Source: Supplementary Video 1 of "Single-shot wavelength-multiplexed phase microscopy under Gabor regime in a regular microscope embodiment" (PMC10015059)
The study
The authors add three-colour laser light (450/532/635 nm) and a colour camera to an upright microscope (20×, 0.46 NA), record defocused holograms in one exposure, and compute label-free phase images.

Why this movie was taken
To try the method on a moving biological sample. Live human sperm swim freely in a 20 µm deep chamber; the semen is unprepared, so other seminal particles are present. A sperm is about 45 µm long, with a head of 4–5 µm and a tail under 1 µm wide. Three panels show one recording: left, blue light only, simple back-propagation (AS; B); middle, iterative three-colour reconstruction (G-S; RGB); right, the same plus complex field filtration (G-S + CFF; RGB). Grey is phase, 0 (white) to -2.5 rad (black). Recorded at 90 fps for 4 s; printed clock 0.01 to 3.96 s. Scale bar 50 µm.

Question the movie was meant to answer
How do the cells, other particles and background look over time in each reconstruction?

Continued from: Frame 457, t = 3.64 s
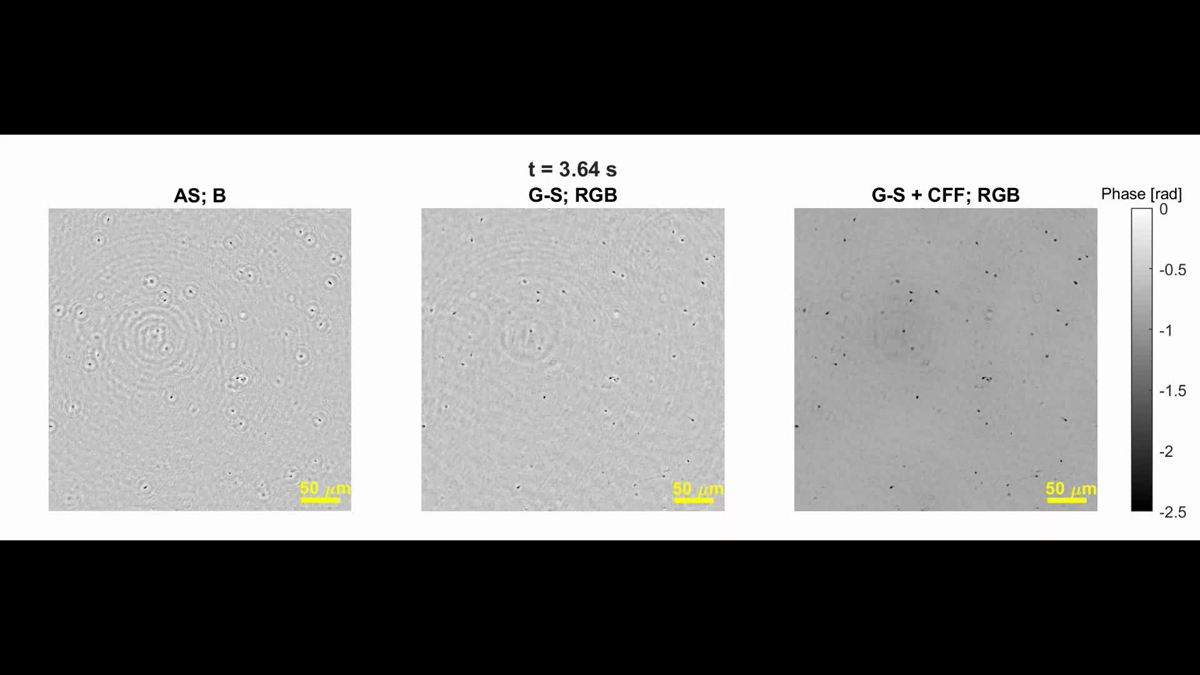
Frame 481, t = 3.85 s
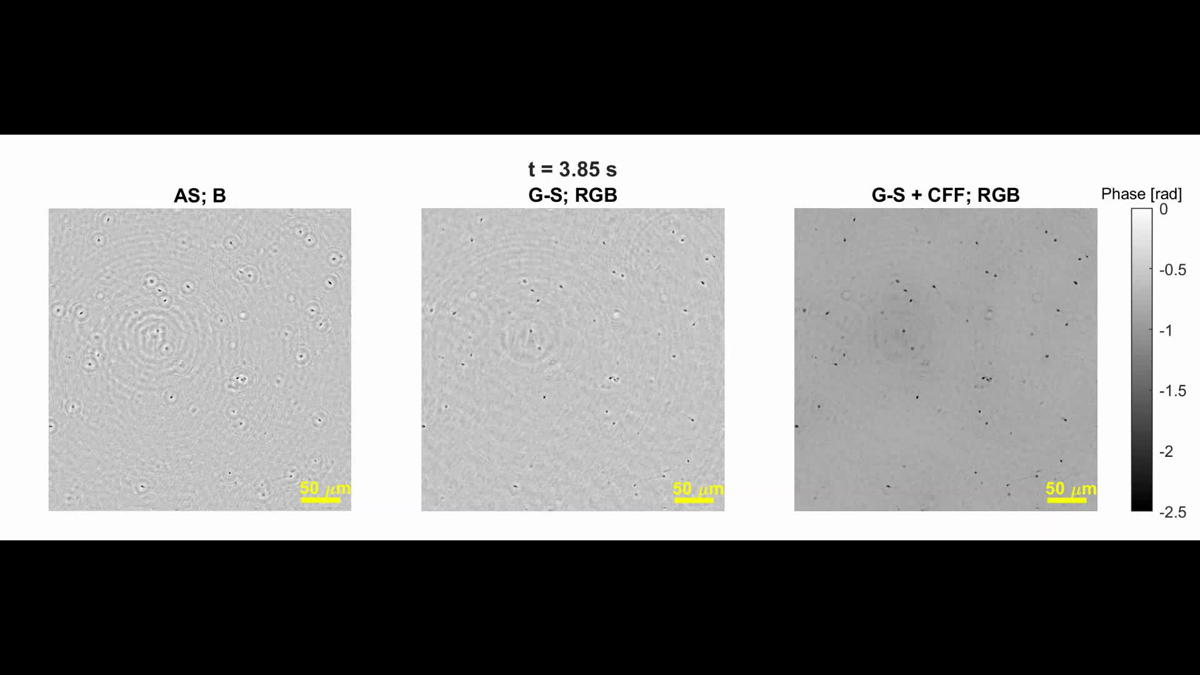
The faster sperm swims on past the stationary body. Its head covers 7–8 µm in 0.21 s, roughly 36 µm/s, so the close pass did not capture it or measurably slow it. The gap to that body opens from about 10 to 14 µm, and the cell heads toward a rounder stationary body about 15 µm away.

Its neighbour now moves almost as fast, about 7 µm (33 µm/s), on a different heading. Their spacing widens to about 36 µm, so any fluid coupling is too weak to hold them together.

Their larger steps cluster together at about 3.76–3.80 s, when the low swimmer also moves at the start of the cluster. The timing therefore gives no evidence of alternating strokes or of a beat frequency; the recording follows net travel well but not the flagellar cycle.

The low swimmer gains about 4 µm; the clump stays fixed.

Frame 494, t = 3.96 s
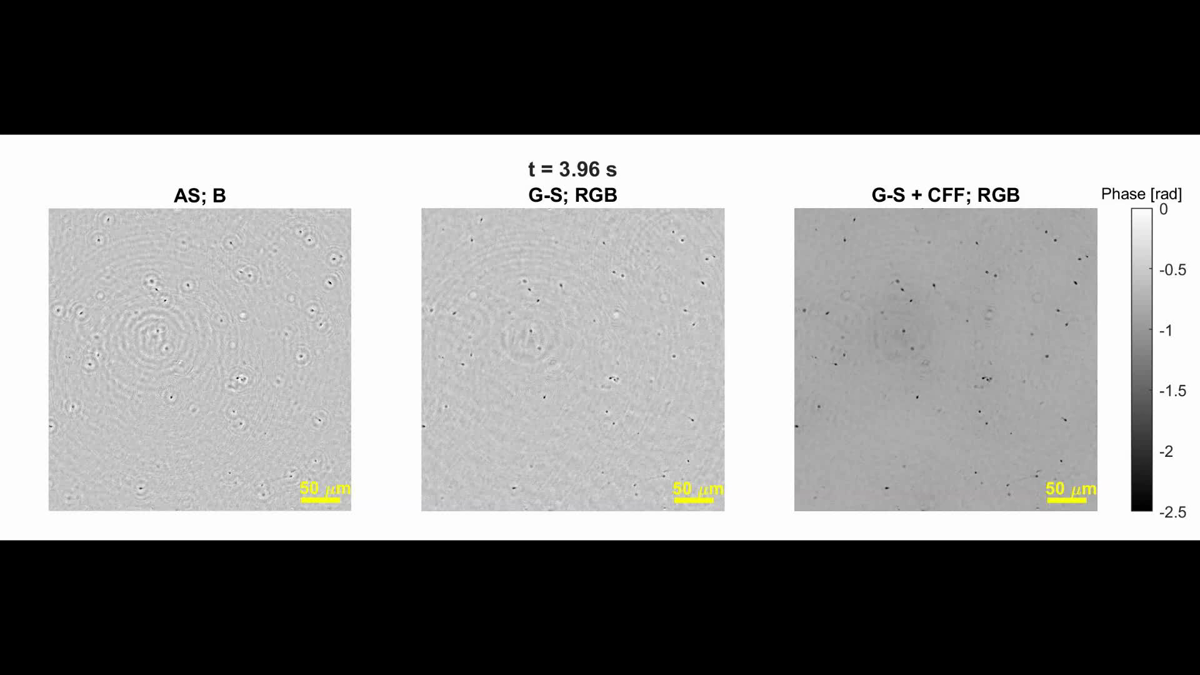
The faster sperm is still swimming as the recording ends. Its head advances about 4 µm in 0.11 s, roughly 36 µm/s, bringing it to about 12 µm from the round stationary body without contact.

Its neighbour gains only 1–2 µm, and the cells are now about 40 µm apart. Over 4 s this neighbour has turned through roughly a half circle, while the faster cell has bent about a quarter turn in the same sense. The low swimmer gains about 3 µm on a path that stayed nearly straight.

Below the clump, the restless body stays about 17 µm from its fixed neighbour and barely moves, so it never became progressive. The head near the scale bar that trails a visible tail has kept the same place, and the tail the same curve, as expected of an immotile or dead sperm.

The clump and most other bodies have held their places for 4 s, so the sperm among them are probably immotile or stuck. A few cells showed sustained self-propulsion, but no swimming tail was resolved, so beat pattern and beating in place remain untested.

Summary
Human sperm swim by bending a flagellum; from other work, dynein sliding axonemal microtubules powers this using ATP. Viscosity stops a cell almost at once when thrust ends, so sustained displacement reports a working tail even when the tail is unseen.

Four heads clearly travelled, in different directions among fixed bodies, which excludes shared flow. The low swimmer followed a nearly straight course for about 80 µm, averaging 20 µm/s. An upper-left swimmer crossed two stationary bodies in projection (images merged at about 1.33–1.41 and 2.32–2.55 s), probably at a different depth, and left the field near 2.8 s after a net 80 µm. Another cell slid past a stationary neighbour by 0.48 s and swam at about 35 µm/s, bending through roughly a quarter turn. The slower sperm beside it turned through about a half circle in the same sense; the two ended about 40 µm apart. A fifth body, below the clump, wandered about 20 µm from a fixed neighbour and then hovered: weakly motile or loosely attached. Most other bodies, including the clump, never moved; sperm among them were probably immotile or stuck.

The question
The movie answers the comparison clearly, but identifies particles only partly. The differences hold at 0.01, 1.05, 2.01, 3.07 and 3.96 s. With AS; B, heads and other compact bodies carry ringed halos, and broad fringes cross the background. G-S; RGB removes most halos and weakens the rings by about a third, but leaves the grain. Adding CFF halves both the grain and the rings relative to AS; B and makes dark bodies stand out, though a weak ring remnant and uneven shading remain. The moving heads can be followed in both three-colour panels, most easily in the last. Stationary sperm usually cannot be separated from other particles. The exceptions show a tail or its stub: near the scale bar, one still head trails a motionless curved line about 35 µm long, probably the flagellum of an immotile sperm, faintly visible in both three-colour panels. No swimming tail is resolved along its length.

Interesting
1. Two neighbouring sperm curved in the same sense, by about 90° and 200°, while the low swimmer stayed nearly straight. From other work, an asymmetric, nearly planar beat gives circular paths (PMC8249298), and human sperm swimming within a micrometre of a surface in viscous medium prefer one turning direction (PMC4667638). Intrinsic asymmetry near a wall could therefore explain both arcs. I am confident in the arcs but not their cause; hydrodynamic coupling is possible, though the slower cell was already turning before the other came close. Tracking depth and tail shape, and comparing lone with paired cells, would test it.

2. The swimmers seem to advance in steps, but the larger steps occur in the same frame in cells up to more than 200 µm apart (for example 0.70, 2.19 and 2.59 s), and their short-term speeds tend to rise and fall together. Uneven frame timing is the likeliest cause, so these steps do not report the flagellar beat. Confidence is fairly high. The original holograms with camera time stamps would settle it; averages over about a second are safer.

3. Motility differed widely within one sample: most bodies stayed fixed, one hovered, and four swam at average speeds of about 20–35 µm/s. I am confident in the contrast, not its cause. Cell-to-cell differences in axoneme function, energy supply or calcium signalling could contribute, as could contact with glass. Viability staining, non-stick chambers and tail imaging would separate dead, stuck and beating-in-place cells.

